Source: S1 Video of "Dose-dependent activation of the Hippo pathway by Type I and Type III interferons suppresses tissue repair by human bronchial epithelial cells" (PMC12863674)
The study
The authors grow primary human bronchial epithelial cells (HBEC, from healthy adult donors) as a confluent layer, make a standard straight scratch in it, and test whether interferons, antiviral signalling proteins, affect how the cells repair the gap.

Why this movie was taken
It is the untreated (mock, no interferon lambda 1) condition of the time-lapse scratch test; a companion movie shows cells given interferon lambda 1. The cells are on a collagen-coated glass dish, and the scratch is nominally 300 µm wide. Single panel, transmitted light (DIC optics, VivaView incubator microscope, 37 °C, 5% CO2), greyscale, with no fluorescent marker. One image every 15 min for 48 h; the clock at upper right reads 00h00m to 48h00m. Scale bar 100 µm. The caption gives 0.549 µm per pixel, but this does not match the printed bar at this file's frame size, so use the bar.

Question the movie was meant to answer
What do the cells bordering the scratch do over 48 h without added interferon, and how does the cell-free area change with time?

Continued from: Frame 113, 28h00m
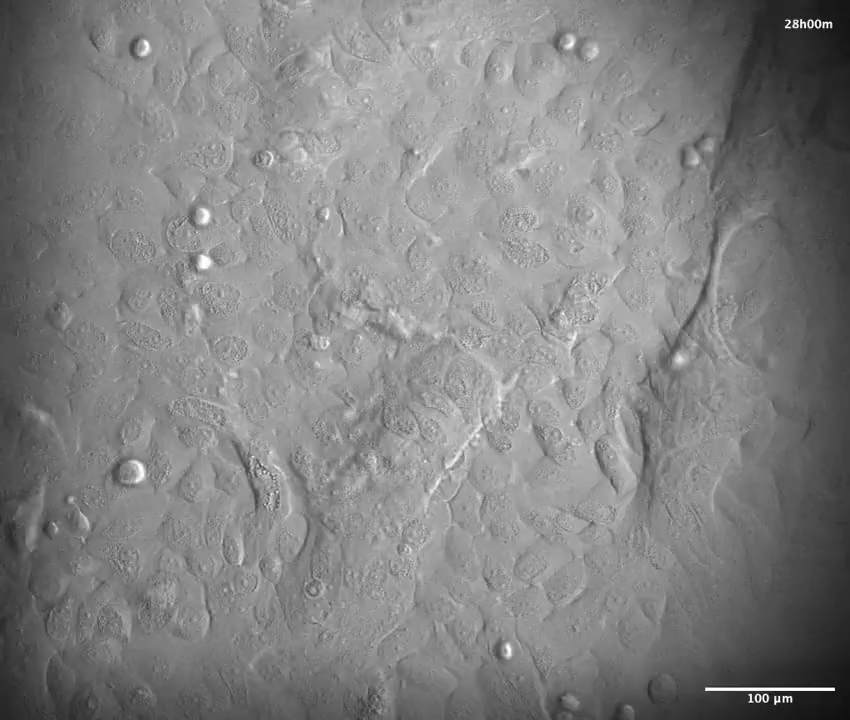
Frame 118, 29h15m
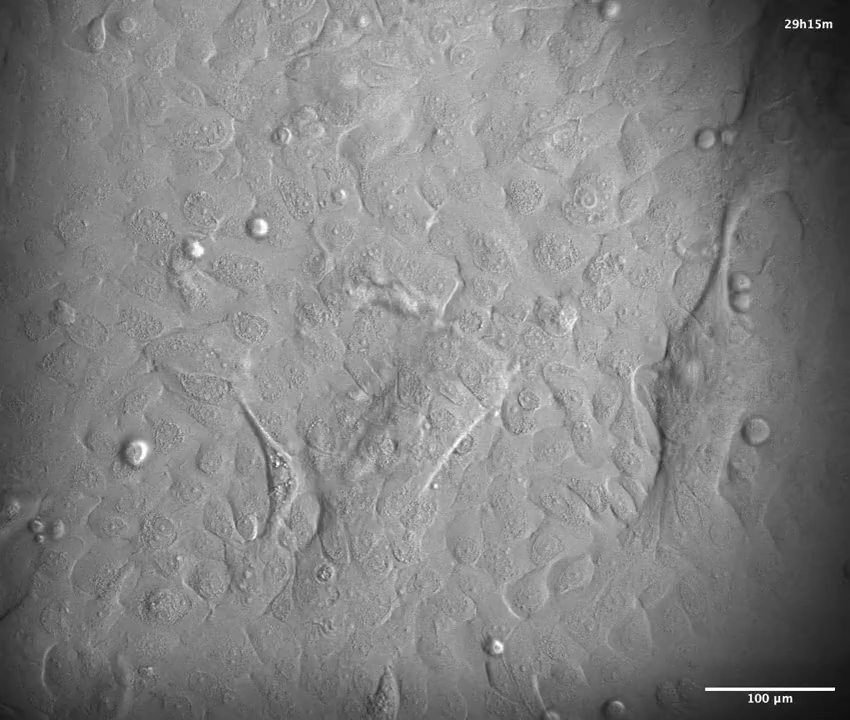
The closed bronchial layer keeps dividing while its flow continues slowly. Beside the middle strand, a cell rounds at 28h30m and forms two matched bodies by 29h00m, still in place and round. Another cell rounds farther down by 29h00m. The earlier pair by the upper band keeps moving with its neighbours but has not flattened. Near the upper left, a sphere that has stayed undivided for two hours comes to lie beside a separate granular oval cell by 28h30m, then shrinks to a small ring by 29h15m, which fits a dying or detached cell better than cleavage. Proliferation probably continues to add density, well after the gap closed.

The paired granular cells each move only about 20–25 µm, but in diverging directions, roughly doubling their separation, so neighbours still exchange places. The coarsely vacuolated cell advances about 30 µm and draws away from a bright granular body, perhaps a shed rear or a separate cell. The packed group's ridge thins and the lower band regains a taut arc, suggesting load has shifted back toward the margin.

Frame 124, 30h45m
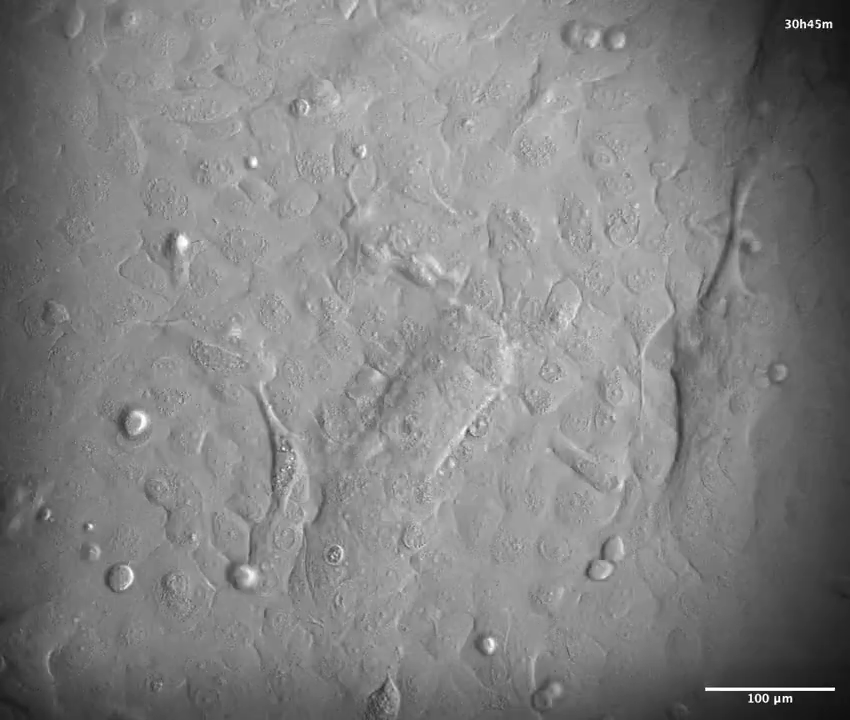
The closed bronchial layer is in a busy stretch of probable division, about as frequent as during closure at 9–11 h, while flow continues. In the lower right of the former wound, an in-sheet cell rounds by 29h45m, is a sphere at 30h00m and becomes two matched bodies by 30h30m. The cell that rounded earlier near the right margin pairs by 29h30m, and a sphere at the top pairs by 30h15m. Two lower-left cells also round, still undivided. Relief from contact inhibition during repair may have let cells enter the cycle hours ago, though no cycle marker tests this. An upper-left sphere instead elongates and shrinks, fitting fragmentation or loss.

The paired granular cells move about 25–35 µm and separate further, one stretching along its path. The packed mid-layer group barely advances and becomes more block-like, probably through crowding or overlap. At the margin, the lower arc resolves into a straight strand ahead of a sharp cell edge, suggesting load on fewer anchors. The bright granular body behind the vacuolated cell gains its own smooth outline, favouring a separate cell over a shed rear.

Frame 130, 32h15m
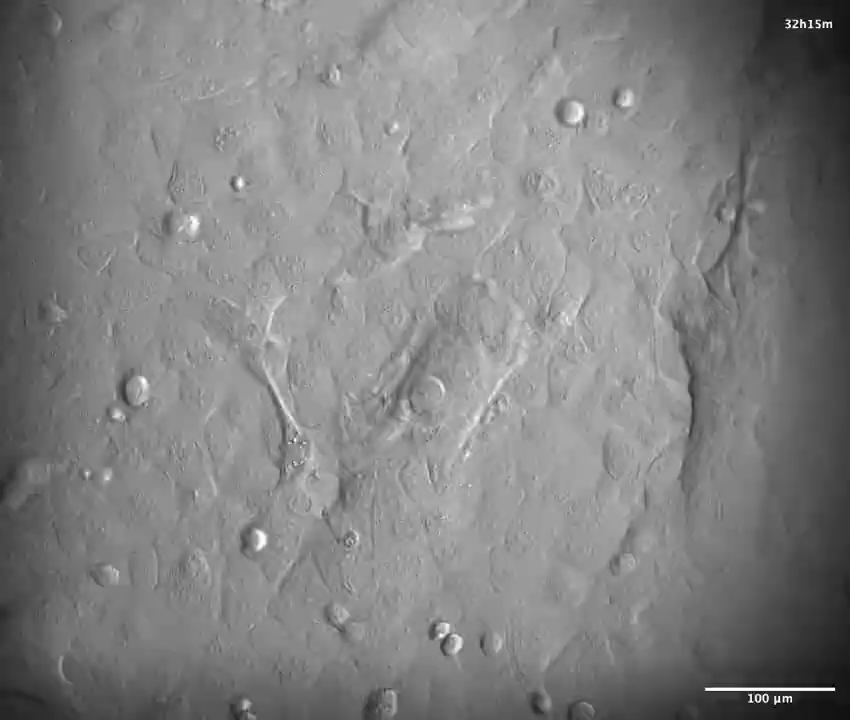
The closed bronchial layer is clearly proliferating, though its daughters settle back slowly. The lower-right pair loses its bright outlines between about 31h00m and 31h45m but is still a compact, raised pair at 32h15m, nearly two hours after it split. At lower left, one rounded cell pairs by 31h15m; one sister then fades, while the other remains a small round body. The other pairs by 31h00m but stays bright and bunches together by 32h00m, so it remains unconfirmed. Two more cells round near the lower centre around 31h15m and pair by 31h45m and 32h15m.

The top pair becomes irregular by 31h15m and appears to drop about 60 µm against the flow by 31h30m, so it was loose and perhaps dying.

Cells in the upper middle still move about 30–40 µm. The packed block develops a folded left side, consistent with crowding, and a smooth round outline within it may be a cell entering mitosis. The middle strand merges with the adjoining band, while the vacuolated spindle keeps its taut process, suggesting load is shifting between attachments.

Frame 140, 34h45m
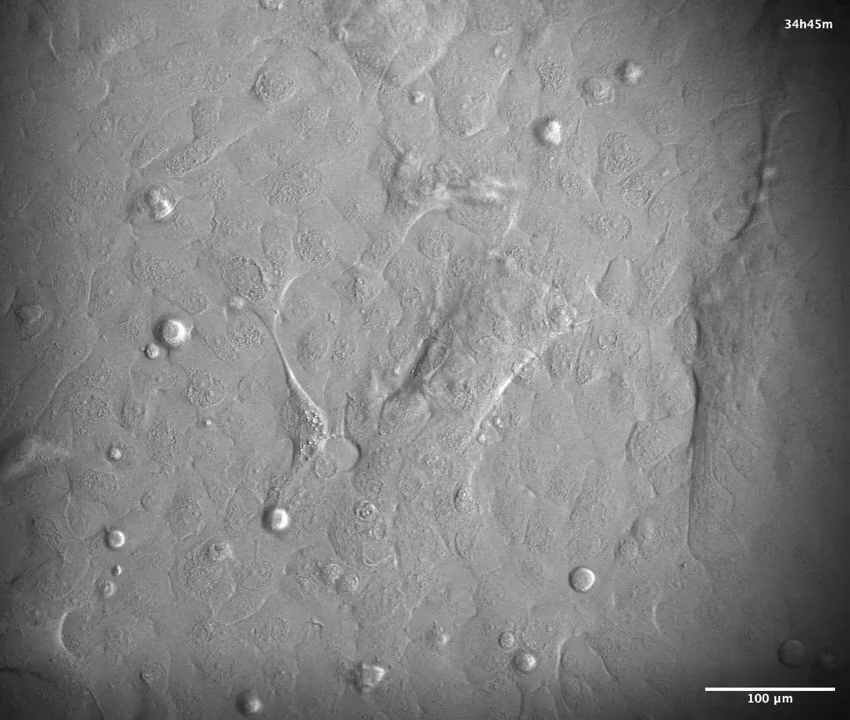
The closed bronchial layer keeps proliferating as it packs, and daughters differ sharply in how fast they re-adhere. The lower-centre pair that split at 32h15m dims within 30 min and both members lie low in the sheet by about 33h00m. The neighbouring pair that split at 31h45m stays round and moves with the flow; it dims at 34h45m but keeps two round outlines, so its fate is unsettled. Re-adhesion may be slow where neighbours leave little room, or these daughters may be dying. A cell farther right rounds from about 34h00m into a smooth sphere about 20 µm across by 34h45m, fitting mitotic entry. Nearby, two rounded bodies converge from about 60 to 20 µm apart, so their closeness is not cleavage.

The smooth circle in the packed block vanishes by 33h30m without visible daughters, weakening the earlier mitosis reading.

Flow continues unevenly and more slowly: an upper-left granular cell moves about 50 µm, the vacuolated spindle only about 25 µm, its process still taut. The lower margin changes from a notched arc to a long, straight edge, probably as tension spreads between anchors. Sharper focus exaggerates the newly visible nuclei.

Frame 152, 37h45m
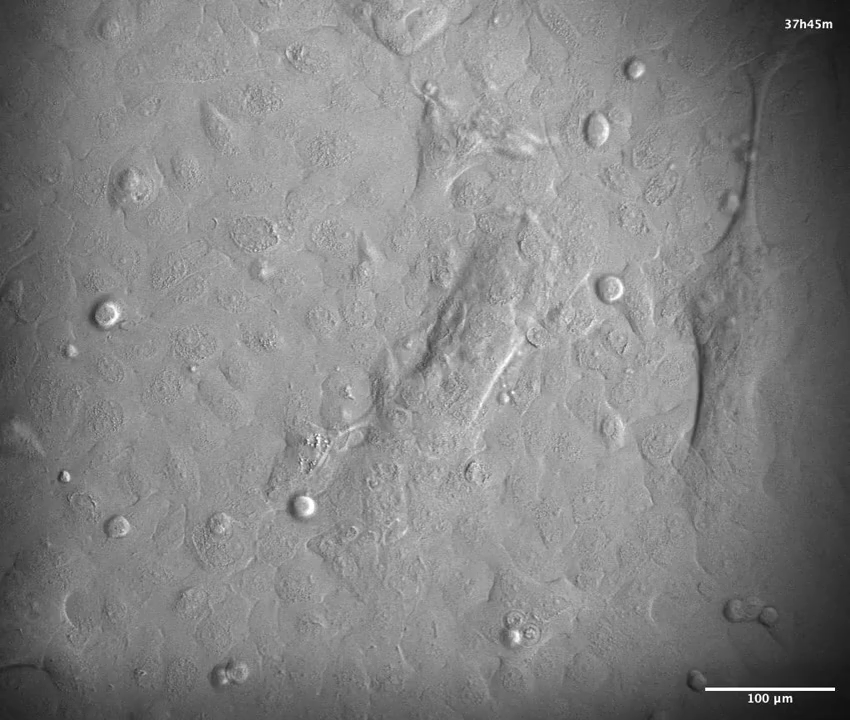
The closed bronchial layer keeps dividing while flow slows and tension moves between attachments. The lower-right sphere read as mitotic entry becomes two smaller bodies by 35h00m. One is gone by 35h45m and the other by 36h45m, fitting cleavage and unequal re-spreading, though flat daughters cannot be picked out. The older lower-centre pair stays rounded and shrinks to small ring-like bodies by about 37h, favouring daughters that die or never re-adhere. Another smooth sphere, about 20 µm across, appears in place between the packed block and the right margin by 37h15m. It may be mitotic, but is undivided.

The vacuolated spindle's long process thins and disappears between 36h45m and 37h15m. A granular cell beside its far end advances about 35 µm in three hours while the spindle's body slips slightly back, so the process was probably stretched until it released. The spindle then becomes compact. The packed block narrows into a ridged column, probably squeezed or contracting, and the lower margin loses its straight lower end and bows again.

A left-hand sphere drifts about 50 µm leftward without dividing, so it is probably loose. No bare gap reopens.

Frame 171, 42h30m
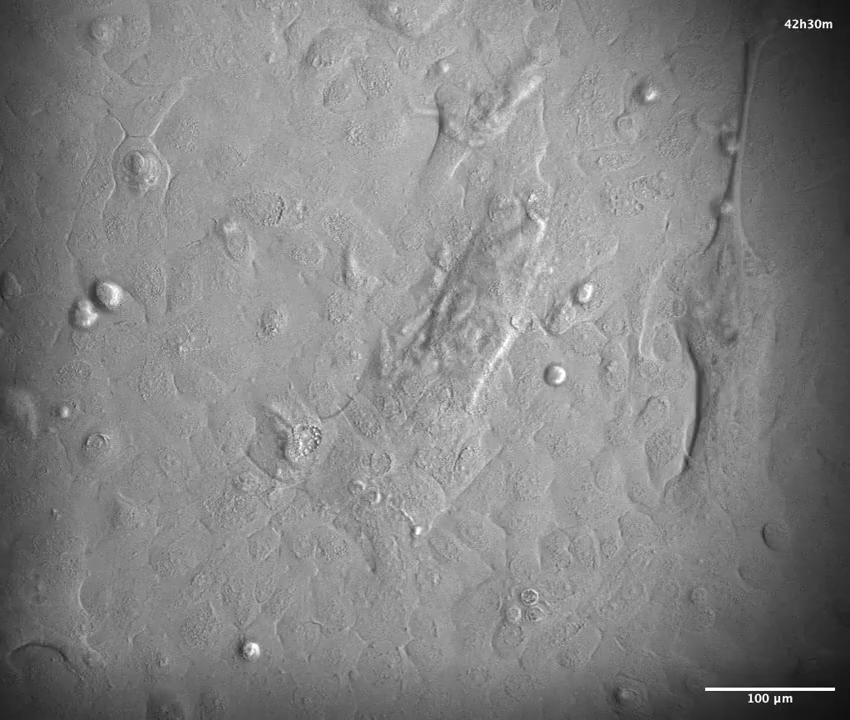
The closed bronchial layer is still dividing, but it is now packing largely in place. The sphere between the packed block and the right margin cleaves into matched bodies by 38h15m, supporting its mitotic reading. The pair stays round for over an hour, then overlaps an elongated cell and becomes lumpy by 41h45m; one bright body remains at 42h30m, so re-spreading, death and displacement are all possible. Farther left, two spheres end up side by side without cleaving: one probably drifted down from above.

The packed block hardly moves, gaining a taut, crooked upper-right edge, while cells above bunch into an oblique ridge. The right margin's upper strand straightens, so tension probably persists around anchors. Below, polygonal borders become clearer, consistent with maturing junctions, though focus may contribute.

Beside the coarsely vacuolated cell, a long-lived sphere moves against it by 41h00m and loses its outline by 41h45m. Engulfment would fit the earlier debris-uptake idea, but overlap or detachment could look similar.

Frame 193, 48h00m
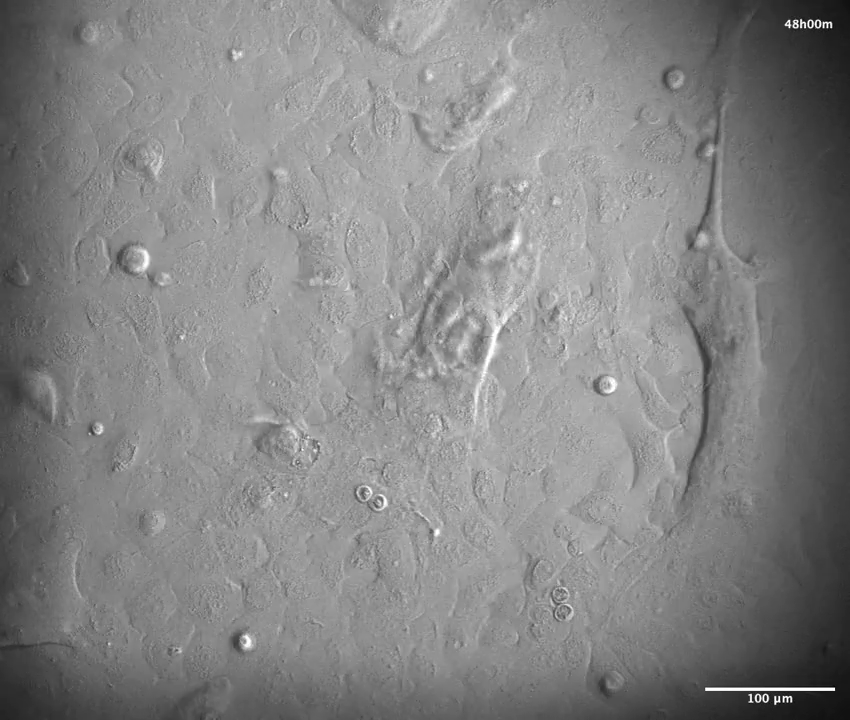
The repaired bronchial layer ends the recording continuous in the former wound, with little net flow and no new cleavage clear. Crowding and maturing junctions probably restrain movement, but pulling continues: the packed block shortens as its crooked upper-right edge draws inward between 43h30m and 45h15m, while its lower edge becomes a taut ridge. The right-hand band gains a distinct outer edge and becomes spindle-like, probably contracting between anchors.

Several rounded bodies now look less like mitoses. The sphere between block and band drifts about 40 µm undivided for over five hours, and two small ring-like pairs also persist without spreading. The last bright body of the 38h15m pair dims by 44h15m into a lumpy cell, leaving its fate unresolved. A smooth body reappears beside the coarsely vacuolated cell at about 43h45m–44h30m, weakening the engulfment reading.

Across 48 h without added interferon, closure came by about 15h30m, mainly through migration although some cells divided while the gap was open, and many more probable divisions followed in the closed layer.

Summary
Bronchial epithelial cells restore cover by switching from neighbour-held sheet to migrating population, then back to packed layer. Freshly scratched borders held for about two hours, probably while cells repaired, re-adhered and polarised. From about 3 h, cells streamed in loosely from both sides. Spindle cells nearly bridged the gap by 6 h, but that bridge dispersed at 6–8 h. More cells then advanced; the fronts met by 12 h and the last patch closed by about 15h30m.

Division overlapped with this migration. Cells rounded and split behind the edges at about 5 and 7 h and inside or beside the open wound at 9–11 h, but too few to account for the advance of the fronts. Closure did not stop movement. The layer flowed toward the upper right at about 15 µm/h, held that pace until about 25 h, then slowed to almost no net flow by 48 h. Probable divisions continued in the closed layer, with another cluster around 29–32 h, and mainly added density. Some daughters flattened within 30 min; others stayed round for hours, drifted or shrank. Meanwhile taut strands, a folded block and a bowed band repeatedly tightened and released, consistent with crowding and actomyosin tension between anchors. In DIC, renewed junctions and barrier function can only be inferred.

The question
Without added interferon, border cells migrate in from both sides and close the gap. The cell-free area, about two-thirds of the field at first, changes little for two hours, then shrinks to about one-third by 6 h and one-eighth by 12 h, and is gone from this field by about 15h30m. Its centre reopens locally at 6–8 h while the total still falls; the lower-left patch closes at about 14h30m and the upper-centre patch last. It stays closed to 48h00m. Frames at 00h00m, 06h00m, 12h00m, 15h30m and 48h00m show this. The movie answers clearly for closure, but only approximately for area: thin cytoplasm resembles bare substrate, and this is one field. In the companion interferon lambda 1 movie a wide gap is still open at 48 h, which fits slower repair, but one field each, with differently placed gaps, cannot establish the effect.

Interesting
1. Coordinated flow outlasts the free edge by about a day. In other work, mature epithelial layers are jammed and wounding can unjam them (PMC7026004); here cells may stay unjammed until density and junctions rise. The flow is clear; the cause is a guess. Test: velocity correlation against density, with E-cadherin imaging and ERK inhibition.

2. Cells divide while the gap is still open, yet their daughters re-spread very unequally, and some never settle. In wounded small airway epithelium, proliferating cells were seen behind the edge from 6 h, with the main rise later (PMC5581193). Cleavage is clear in several cases; how many daughters survive is not. Test: FUCCI and H2B reporters, a death dye, EdU pulses, and mitomycin C to ask whether closure needs division.

3. A ridged block and band form and persist in the closed layer. They may be overlapping cells contracting between anchors, a site of crowding or extrusion. The structures are clear, but contraction versus passive compression is unresolved. Test: confocal sections with actin and phospho-myosin, laser cutting to measure recoil, and blebbistatin.

